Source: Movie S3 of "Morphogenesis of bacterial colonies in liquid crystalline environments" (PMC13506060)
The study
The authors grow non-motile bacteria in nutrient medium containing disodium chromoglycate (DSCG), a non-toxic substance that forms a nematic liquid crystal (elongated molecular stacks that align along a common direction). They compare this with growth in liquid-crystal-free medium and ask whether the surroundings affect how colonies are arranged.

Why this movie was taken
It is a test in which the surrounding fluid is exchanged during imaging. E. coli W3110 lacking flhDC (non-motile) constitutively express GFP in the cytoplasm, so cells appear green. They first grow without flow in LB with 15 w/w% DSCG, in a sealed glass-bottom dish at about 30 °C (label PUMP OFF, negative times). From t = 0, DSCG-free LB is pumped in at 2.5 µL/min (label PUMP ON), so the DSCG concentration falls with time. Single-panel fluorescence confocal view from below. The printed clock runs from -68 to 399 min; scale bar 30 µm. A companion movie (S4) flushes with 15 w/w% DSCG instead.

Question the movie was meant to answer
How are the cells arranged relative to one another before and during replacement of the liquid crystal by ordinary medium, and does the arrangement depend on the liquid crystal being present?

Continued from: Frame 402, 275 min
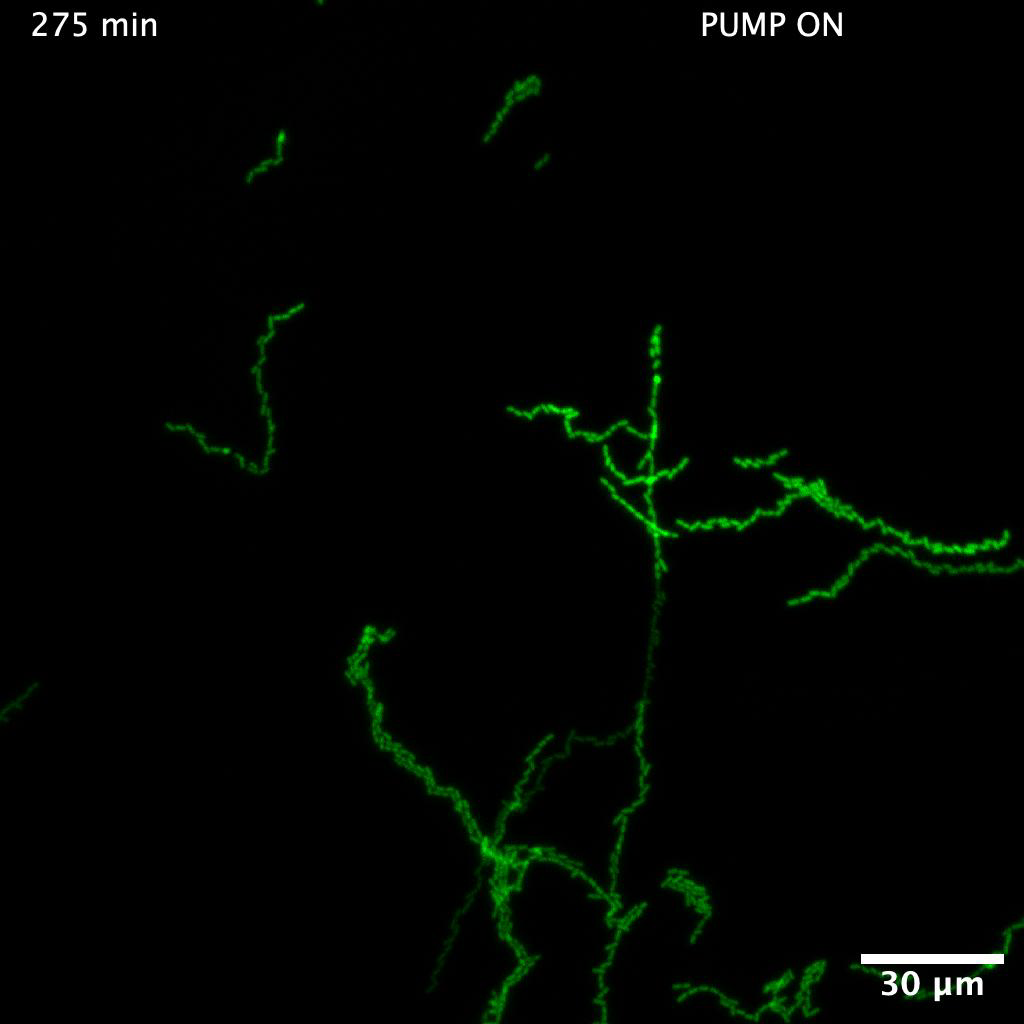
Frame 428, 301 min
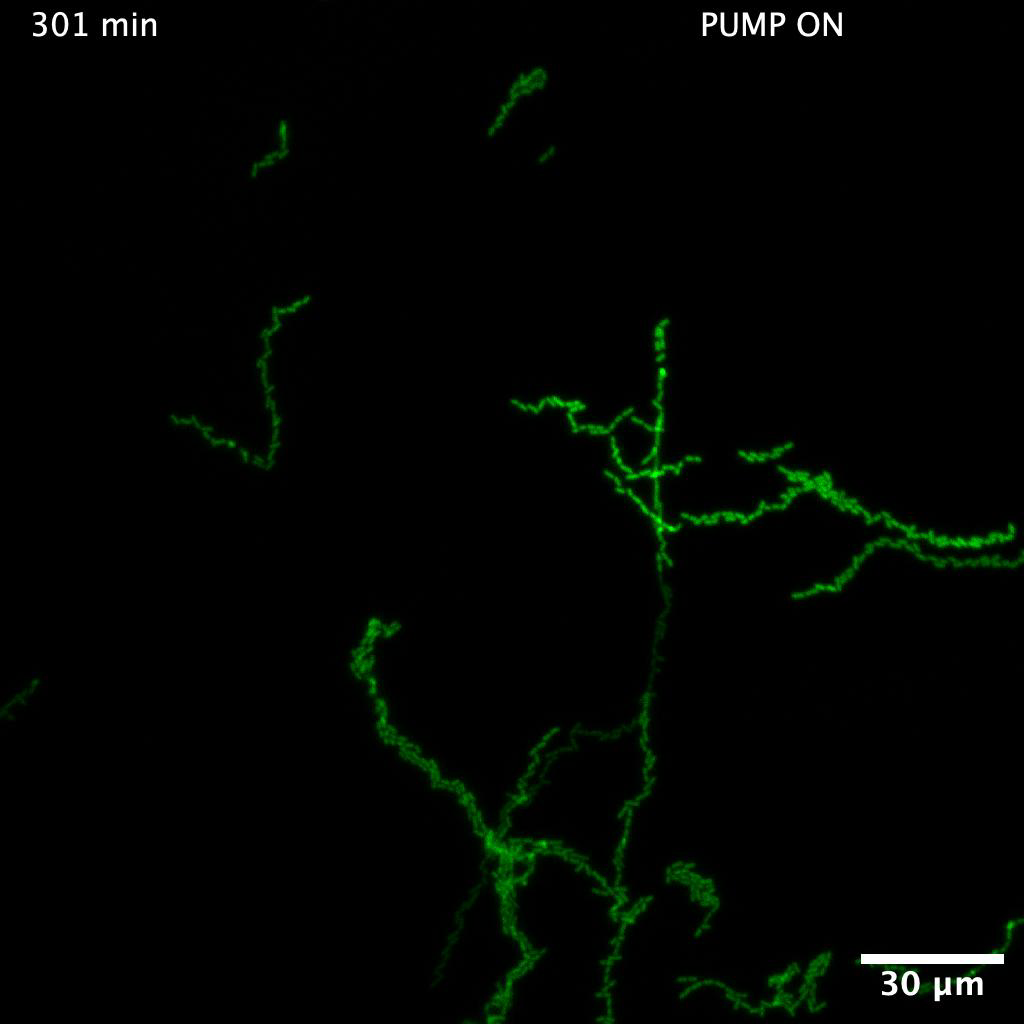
The colony stays pinned to the glass, and its slow growth now shows up almost only as local hinging and parting of single rods. After a shared shift of 1–2 µm (probably drift), file spans change by only a few percent, against roughly 40% growth expected at the early rate. The severed piece keeps its span of about 19 µm but kinks near its outer end, where a small gap has opened by 301 min, so its steady straight extension has stopped. Small added length could now be bending it between adhered cells, though a weak junction giving way would look similar. In the U-shaped run crossing the dim-ended arm, the outermost cells turn into a step by 297 min, shifting that end about 2 µm. The anchored fragment's hump, already slipped at its apex, opens further, leaving its two limbs separate.

Near the dim-ended arm's free end the gaps and bright spot persist, so they reflect a lasting change, whether tipped cells, parted sisters or GFP loss. Most sisters remain end to end despite prolonged washing. Adhesion and wall links could explain this without DSCG, whose remaining level is unknown.

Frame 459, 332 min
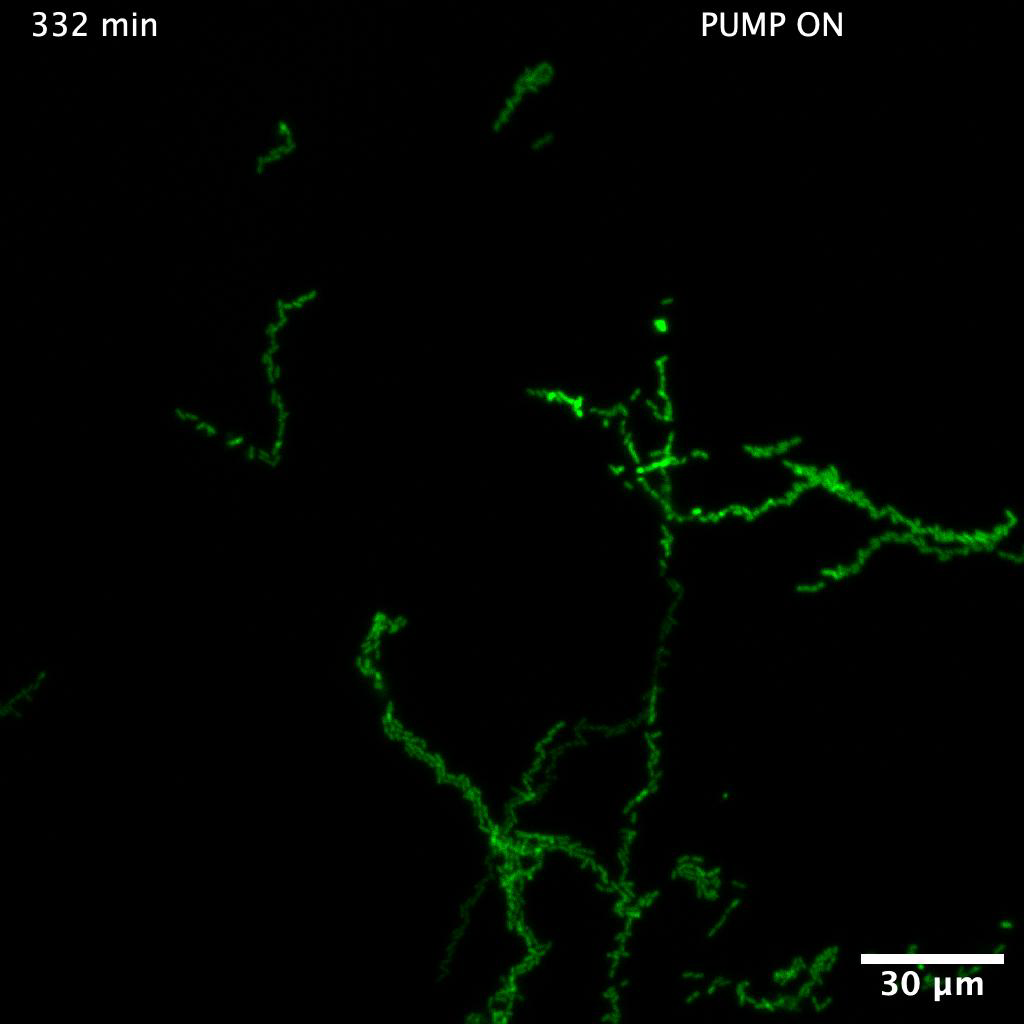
The colony is coming apart at the level of individual sister junctions: cells that stayed end to end while pinned now separate, mostly without travelling far. It starts gradually. By about 313 min the severed piece has lost contact with its outermost cells, and by 322 min gaps run along one limb of the isolated V-shaped file.

Between 327 and 332 min the loosening jumps around the crossing. The anchored fragment and the dim-ended arm near it split into separate rods; the fragment's outer end pulls in by roughly 2–3 µm beyond the shared drift. Growth is too slow for this, so a flow pulse or local detachment probably pulled open weak junctions. Bright compact spots there may be tipped or stacked cells.

A gap also opens in the bundle, and clusters near the pinned chains shed short runs. This weakens my suggestion that wall links keep most sisters aligned. DSCG loss may have removed the remaining restraint, but slow wall cleavage fits too. Larger bundles largely hold, so adhesion or packing still matters.

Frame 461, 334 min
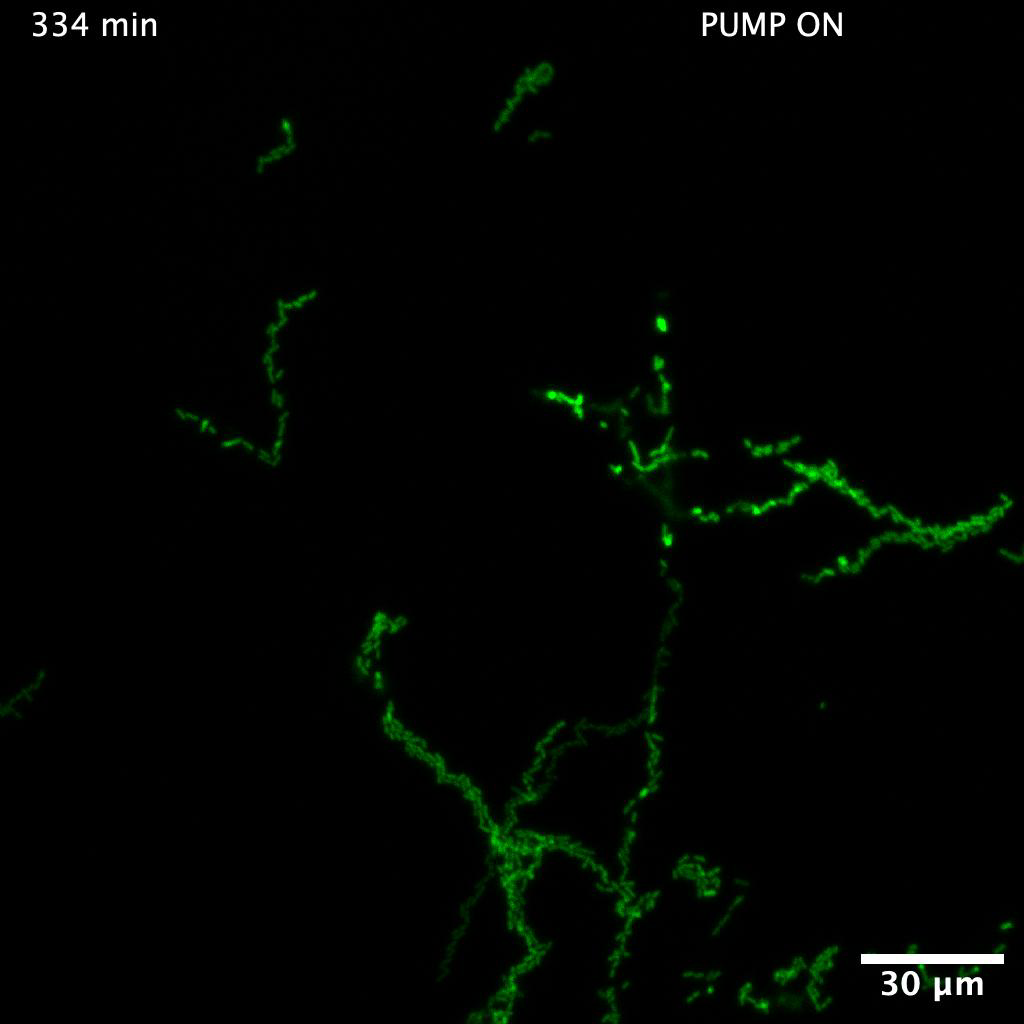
Around the crossing, the loosened cells now seem to be losing their hold on the glass, so adhesion is failing locally along with the sister junctions. Most of the change comes between 333 and 334 min. A stretch of the dim-ended arm's brighter part and part of the anchored fragment fade to a blur while rods beside them stay sharp, which fits lifting out of focus rather than loss of GFP. Some remaining rods shorten to bright spots, probably tipping upright, and gaps open along the inner half of the free file, which leads to the nearby bundle.

That bundle moves too. Its hooked tip is displaced by about 3 µm and its outer part straightens, its parallel files lie closer together, and a strand beside it becomes clearly separate. The short piece next to it breaks into rods. Growth cannot act this fast; a flow pulse pulling on weakly held chains is likely. The larger chains farther along the dim-ended arm barely change, so general loss of DSCG alone would not explain where this starts.

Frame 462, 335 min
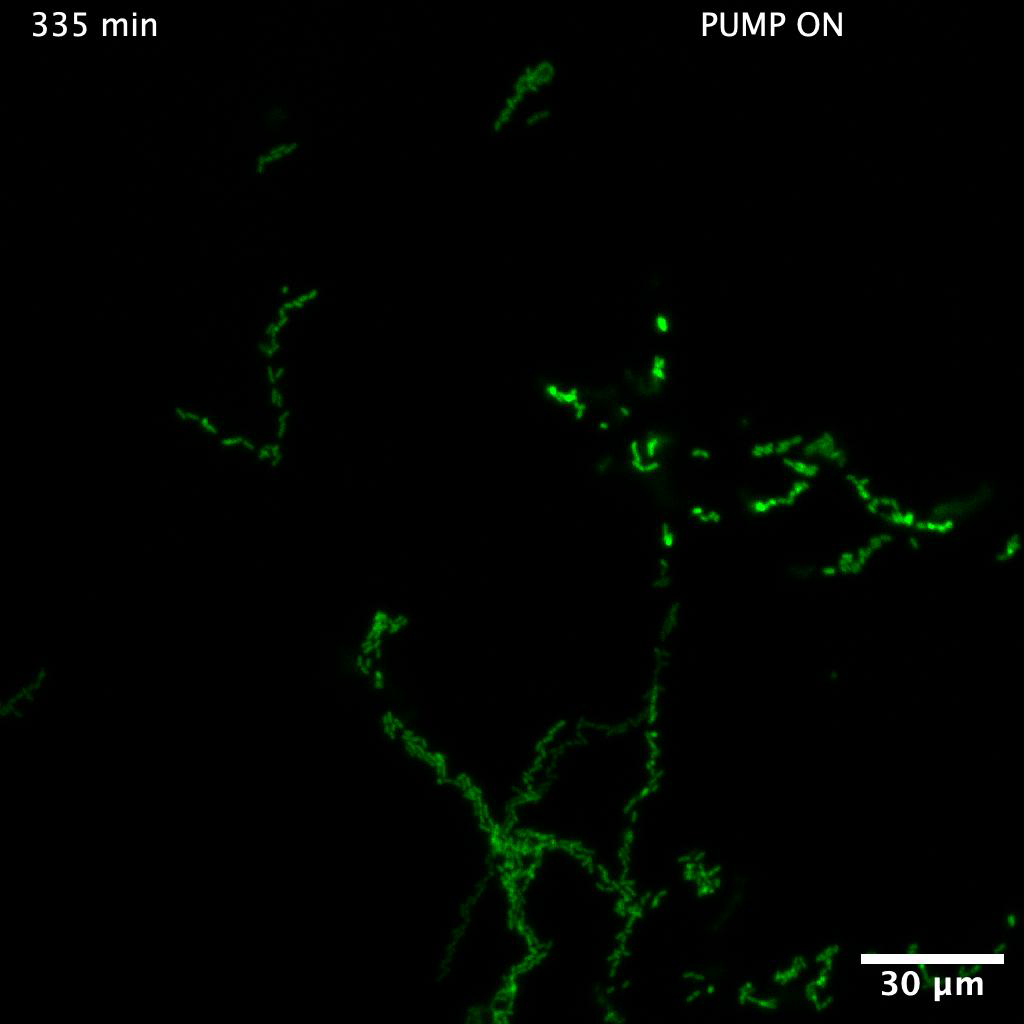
Cell-cell and cell-glass contacts are now failing together, and lateral packing no longer protects the chains: within a minute the side-by-side bundle near the crossing splits into at least five pieces. Its hub and outer 12 µm or so blur while neighbouring rods stay sharp, so these parts are probably lifting off the glass. The lower limb separates, and a gap opens between paired files. Surviving pieces stay within a few µm of their old places, often with a few cells still end to end.

The loosening also reaches distant cells. One limb of the small bent piece leaves focus, gaps widen in the V-shaped file, and the dim-ended arm and the bundle at its far end show new breaks. This weakens my view of a mainly local flow pull. DSCG dilution may be removing a shared attraction that held cells to each other and to the glass, with flow lifting what comes loose. Neither the flow nor the DSCG concentration is measured here.

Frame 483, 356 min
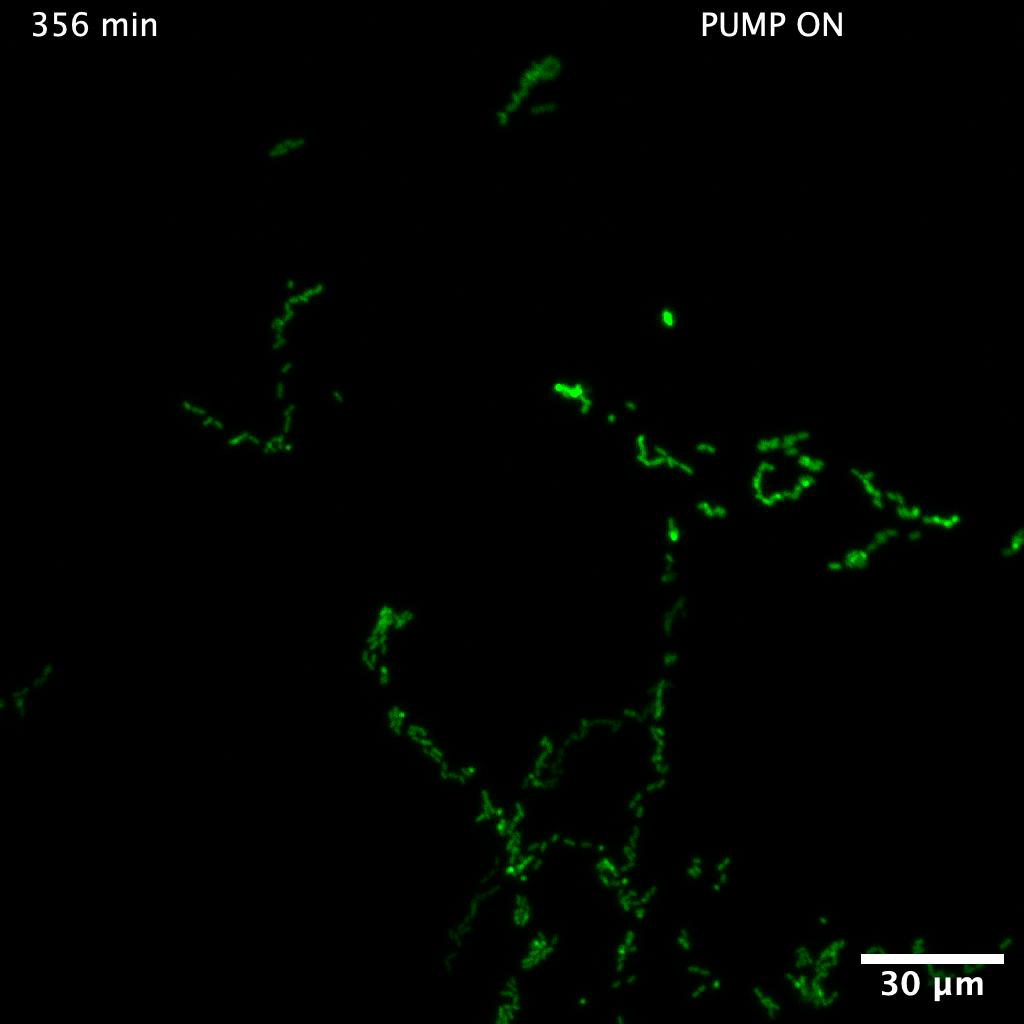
The last large bundles are now losing the cells that cling only to other cells, leaving mostly those held directly by the glass. The dense hub where the larger bundles meet is still intact at 338 min, turns hazy by 342 and has thinned to scattered rods by 346. The thick link from the hub to the chain running toward the crossing is left as a broken line of single rods, and the bundle leading away from the hub splits into clumps. The missing cells probably lifted off and were carried away; their destination is not visible.

Near the crossing, the severed lower limb hooks into a C by 338 min, and the blurred pieces beside it and above the crossing leave focus. After 346 min almost nothing moves, apart from slight drift. Many glass contacts survive, while side-by-side contacts fail most widely.

Flow alone is an unlikely cause, because bundles in the companion persist for more than 500 min at the same flow in constant DSCG. Loss of the larger bundles about 10 min after the crossing fits DSCG dilution removing a lateral attraction, possibly depletion. Polymer-induced depletion clumps of other bacteria likewise disperse on dilution (PMC9243289), but DSCG's role is a guess. Short end-to-end runs remain, so residual wall links or adhesion still matter.

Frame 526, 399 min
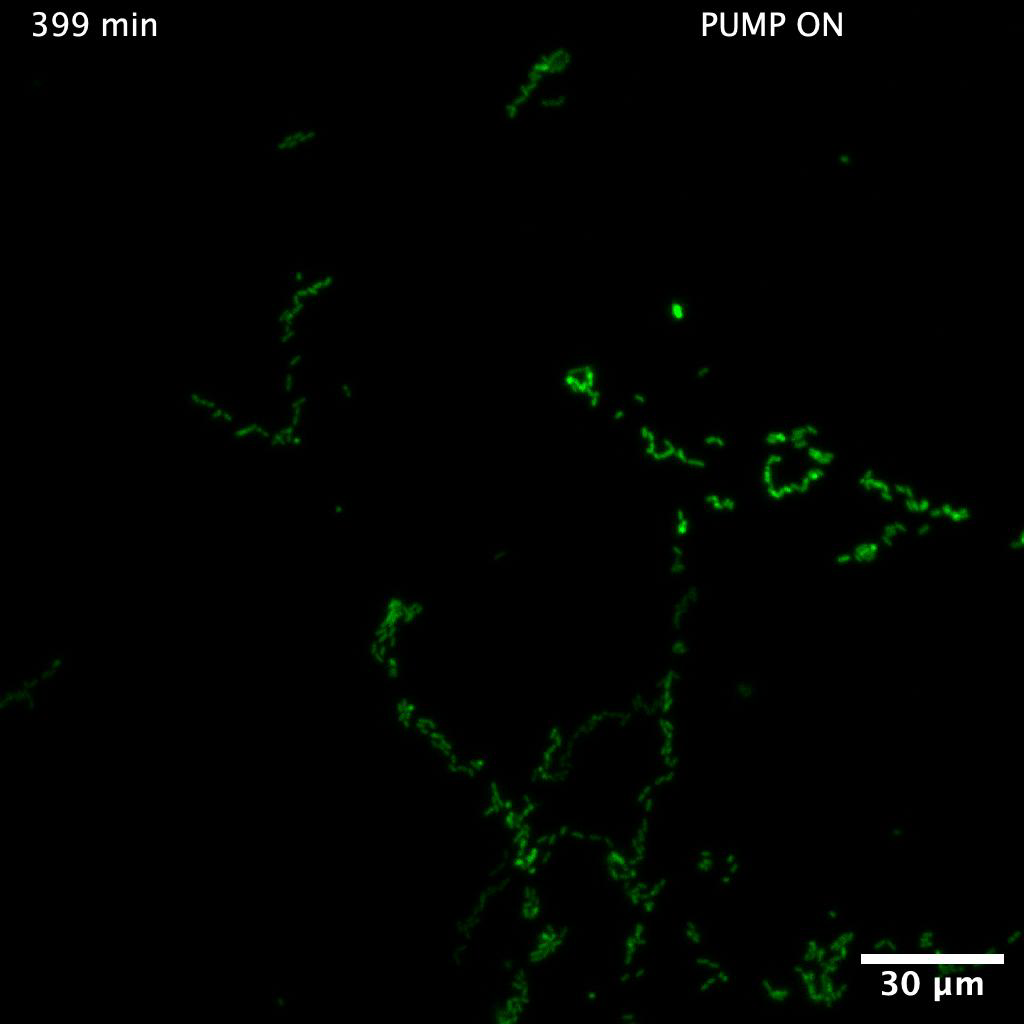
The surviving cells are now a residue held mainly by the glass, while loose cells travel singly through the surrounding medium. Apart from a shared drift of about 2 to 3 µm, nearly every fragment keeps its place and shape. From about 372 to 378 min, isolated spots and short rods come and go in the empty areas, most numerous around 392 min. They are probably detached cells, from this colony or upstream, carried by flow or Brownian motion; none visibly joins a chain. The few isolated rods that can be measured are about 2.5 µm long, shorter than the 4 µm cells of the early chain.

The main local change is early: by 363 min, the bright clump near the crossing opens into a ring about 6 µm across, then stays put. Its cells probably tilted or splayed after losing lateral contact. Fragments show almost no net elongation, against roughly 80% at the early rate, so growth has nearly stopped or new cells are leaving.

Overall, continuous single-file chains give way to scattered rods and lone cells. In the companion flushed at the same rate with DSCG, cells at this age are still end to end in smooth, densely bundled chains. Flow alone therefore does not scatter them, which supports a need for DSCG. Adhesion and slowed growth differ between the two movies and could contribute.

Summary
Non-motile E. coli rods elongate, divide at mid-cell and leave sisters pole to pole; the surroundings and any remaining wall links then decide whether they stay in line. In nematic DSCG, the chain grew as one file from four rods (about 16 µm, −126 min) to about 33 µm (−68 min) and 70 µm (−9 min), doubling every 50–55 min. It kept this rate and continuity early in the wash. From 65 min it bowed and then folded, probably because growth outpaced its ability to push long arms through the medium. Junctions acted as hinges until one parted by 102 min, and more broke by 156 min, while growth began to slow. Flow probably then swept unpinned chains about (179–188 min), carrying the dim-ended arm across the colony; bundles came into view and settled on the glass by 193 min. Pinned files slowly became jagged while net elongation was small. Between about 327 and 346 min, end-to-end and side-by-side contacts failed widely. By 399 min, mostly glass-held rods, short runs and clumps remained, with a few isolated cells.

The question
Before replacement, cells form one continuous end-to-end file (−126 to −9 min). During replacement this order is lost in steps: the file folds and kinks (96 min), breaks into chains and bundles (187 min), becomes jagged but largely connected (301 min), then separates into short runs and scattered rods (399 min). The companion movies show which steps need dilution. Folding, parted junctions and side-by-side bundles also occur when the flush contains DSCG, so growth and drag can explain them. Jagged files and scattering into single rods do not: in that companion, chains stay smooth, end to end and increasingly bundled to 509 min at the same flow. In medium without DSCG, cells form a compact disordered cluster and later disperse. Together this supports dependence on DSCG and argues against flow alone. DSCG concentration is not measured, only one flushed field is shown per condition, and pinning to the glass and slower growth accompany dilution here.

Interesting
1. Order fails in two stages: chains become jagged from 193 min, but cells come apart mainly at 327–346 min. Nematic alignment may vanish first, and a depletion-like attraction only at lower DSCG. Polymer-driven clumps of other bacteria do disperse on dilution (PMC9243289). The sequence is clear, the cause uncertain. Polarised imaging with a dye tracer, and stepwise dilution, could test this.

2. Elongation slows from about 145 min, before the chains settle, and isolated late rods measure about 2.5 µm against 4 µm at first. Division may have outlasted elongation, as in nutrient-limited cells, although osmotic change, cooling or cell loss could contribute. In the DSCG-flush companion the area covered by cells keeps rising about ninefold between 199 and 509 min, partly by chains entering, so flow alone does not stop growth. Slowing is fairly certain; shortening is tentative, since few rods can be measured and tilt shortens them. Membrane staining, single-cell tracking and temperature logging would help.

3. GFP changes in sharp steps along the early chain, and the blocks lengthen with growth. A step still marks the dim-ended arm after it has swept across the colony. Chain position may therefore preserve lineage, with expression differences inherited over several divisions. I am moderately confident; a second constitutive reporter and lineage tracking from the founder could separate this from focus effects or plasmid loss, if GFP is plasmid-borne.

